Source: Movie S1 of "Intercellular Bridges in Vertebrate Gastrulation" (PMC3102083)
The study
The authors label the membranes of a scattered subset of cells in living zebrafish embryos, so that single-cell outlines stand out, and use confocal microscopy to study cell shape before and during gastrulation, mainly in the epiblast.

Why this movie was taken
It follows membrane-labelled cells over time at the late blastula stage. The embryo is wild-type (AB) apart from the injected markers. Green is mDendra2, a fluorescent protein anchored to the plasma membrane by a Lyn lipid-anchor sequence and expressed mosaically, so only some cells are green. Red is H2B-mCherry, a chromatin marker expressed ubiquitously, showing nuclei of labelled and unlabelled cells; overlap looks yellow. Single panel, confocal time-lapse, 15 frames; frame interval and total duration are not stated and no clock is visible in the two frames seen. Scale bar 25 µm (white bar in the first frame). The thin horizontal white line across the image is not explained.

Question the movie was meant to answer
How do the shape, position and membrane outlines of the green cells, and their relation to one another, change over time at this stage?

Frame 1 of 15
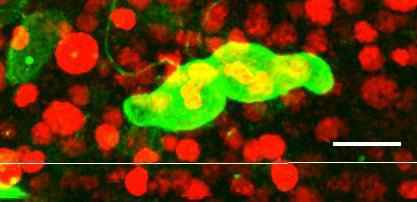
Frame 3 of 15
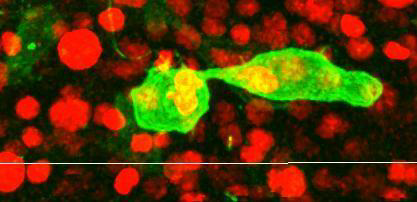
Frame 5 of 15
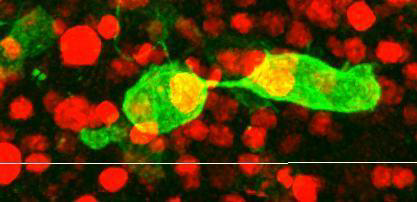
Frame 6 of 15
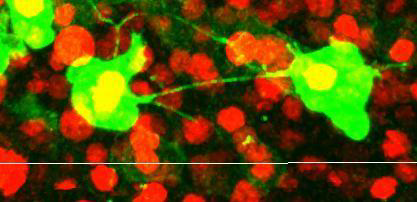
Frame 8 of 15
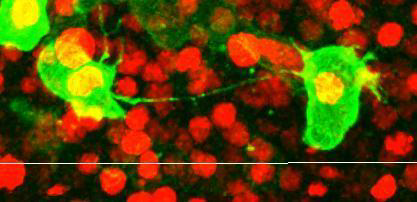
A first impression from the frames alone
Each cell of the pair may carry a second long thin link, so bridges could form chains across cell generations. Frames show a long curved process reaching the near cell before separation (1). A forked process still lies close to the same place in frames 6-8. The far cell has another fine line running from its rear toward a weakly labelled elongated cell (frames 6-7, clearer in 11-15). If the main thread joins sisters, an older process on each cell could be a bridge left from the previous division, which would make a branching, lineage-ordered network. That is inference; filopodia and retraction fibres look similar.

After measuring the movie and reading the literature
Dividing fish cell may keep an older thread
In this zebrafish embryo one of two daughter cells has an older thread beside it as well as the new one to its sister, and companion movies show a few cells with two threads, but no movie shows that both threads on one cell came from divisions, and the supposed second link on the other daughter is mostly the edge of a neighbouring cell.

The decisive tests cannot be run here. To show chains across generations one must see both links on a cell arise by division and know where the older one ends. No movie does this: 0 cells qualify. What follows is support for a possibility.

The movie follows a dividing zebrafish deep cell whose daughters move apart on a thin thread. The first reader saw a second thread on each. It is real on one of the two. On the near daughter an older thread runs 38-50 um from the cell to the image edge in 5 of 5 frames before a cut, more thread-like than every one of 83-107 control paths per frame. It is there in frame 1, before the sisters separate. Its far end is out of view. Between frames 5 and 6 the record jumps (nuclear correlation 0.27, elsewhere at least 0.71; brightness step), so the forked process seen later cannot be called the same structure; it also changes form.

On the far daughter, 4 of 4 lines traced in frames 8-9 have dim cytoplasm on one side only, as a neighbour's outline does. Frame 6 did not show this, but is saturated. A separate process in frames 11-15 is 9-10 um, filopodium-sized. An inherited bridge would pass to one daughter only, so the model does not need a second one here (inference).

Companion movies help, in small numbers. In S4 one bridged cell divides and one daughter keeps the thread; the new tether is only 16-33 minutes old, and surface-layer bridges normally last about 26 minutes. In S2 three cells lie in a row for 77 minutes, threads at both sides of the middle cell in 17 of 17 frames, although short spikes rival them in two and a bridge merely passing the cell is not excluded. In S3 a cell has two threads, one lasting about 135 minutes; its partner pinches in two, but a half fragments, so this may be death rather than division. In all, 3 of 5 movies hold a cell with two long threads.

The source paper reports birth by division and survival through mitosis, and Fig 2C-C' pictures the row, but it speaks only of pairs. The nearest other result is the bridged arrays of rab25b mutant surface cells. What remains new is small: an unremarked older thread on one daughter, and the suggestion, untested, that bridges of successive divisions coexist. Tracking two successive divisions in 3D with a midbody marker would settle it.

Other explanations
For the near thread (with 0.55 above, these sum to 1):
1. Filopodium or retraction fibre, 0.2. For: interval unknown; processes of frames 6-10 fork and change. Against: 38-50 um, smooth, same course in 5 of 5 frames.
2. Thread of other cells crossing in projection, 0.15. For: no z data, and the cell body is saturated. Against: it ends at or near the moving cell border in frames 1-5 (by eye).
3. Nanotube or cytoneme not born by division, 0.1. For: birth not filmed. Against: the paper saw bridges form by division.
For the far cell: outline of a dim neighbour plus a short process, 0.85 (one-sided flanks 4 of 4 in frames 8-9; length 9-10 um). Against: symmetric flanks in frames 6 and 15.
For the S2 row: one bridge passing over or under the middle cell, 0.25. For: the legend speaks of a single bridge, and in frame 11 a loop lies beside the cell. Against: both contacts stay at the border as the cell moves; the authors mark the segments with different symbols.

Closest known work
PMC3102083 (opened in full; source, and the nearest): same threads, birth by division, survival through mitosis, and pictures of a three-cell row. Left as new: only naming the older thread on one daughter in Movie S1 and pointing out that rows exist; lineage order is left as a hypothesis.
PMC8034978 (opened, passages): zebrafish EVL; wild-type bridges about 26 min (n = 17), and MZrab25b mutant cells joined in arrays by cytokinetic bridges (Fig 4D). Differs: surface layer, mutant, one multipolar division rather than successive ones.
PMC7062744 (opened, passages): Kupffer's vesicle cells joined by cytokinetic bridges, described for sister pairs in the passages read.
PMC6997949 (opened, passages): review citing the source as division-linked bridges between distant pairs; no chains in the passages read.
PMC9669650, PMC11385318, PMC4312039 (search abstracts only, NOT opened): germline cells linked over successive divisions; same principle, different tissue.

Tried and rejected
Rejected: one continuous second process on the near cell over frames 1-9 (cut between 5 and 6, process changes form after it). Rejected: a long second link on the far cell in frames 6-15. Rejected: S4 as proof of a lasting chain (tether 16-33 min old). Rejected: S3 as proof of division of a bridged cell (a half fragments). Measurements against or useless: flank test in frame 6 (0.13) and frame 15 (0.01, 0.07); decoy contrast maximum above the thread's; S2 spikes matching a thread in frames 3 and 5. S5 not counted: long processes there may be protrusions or the breaking bridge. Searches found no report of generation-spanning bridge chains in a normal vertebrate gastrula; they cover titles and abstracts of open papers only and did not return the somatic ring-canal papers I looked for, so absence is weak evidence.

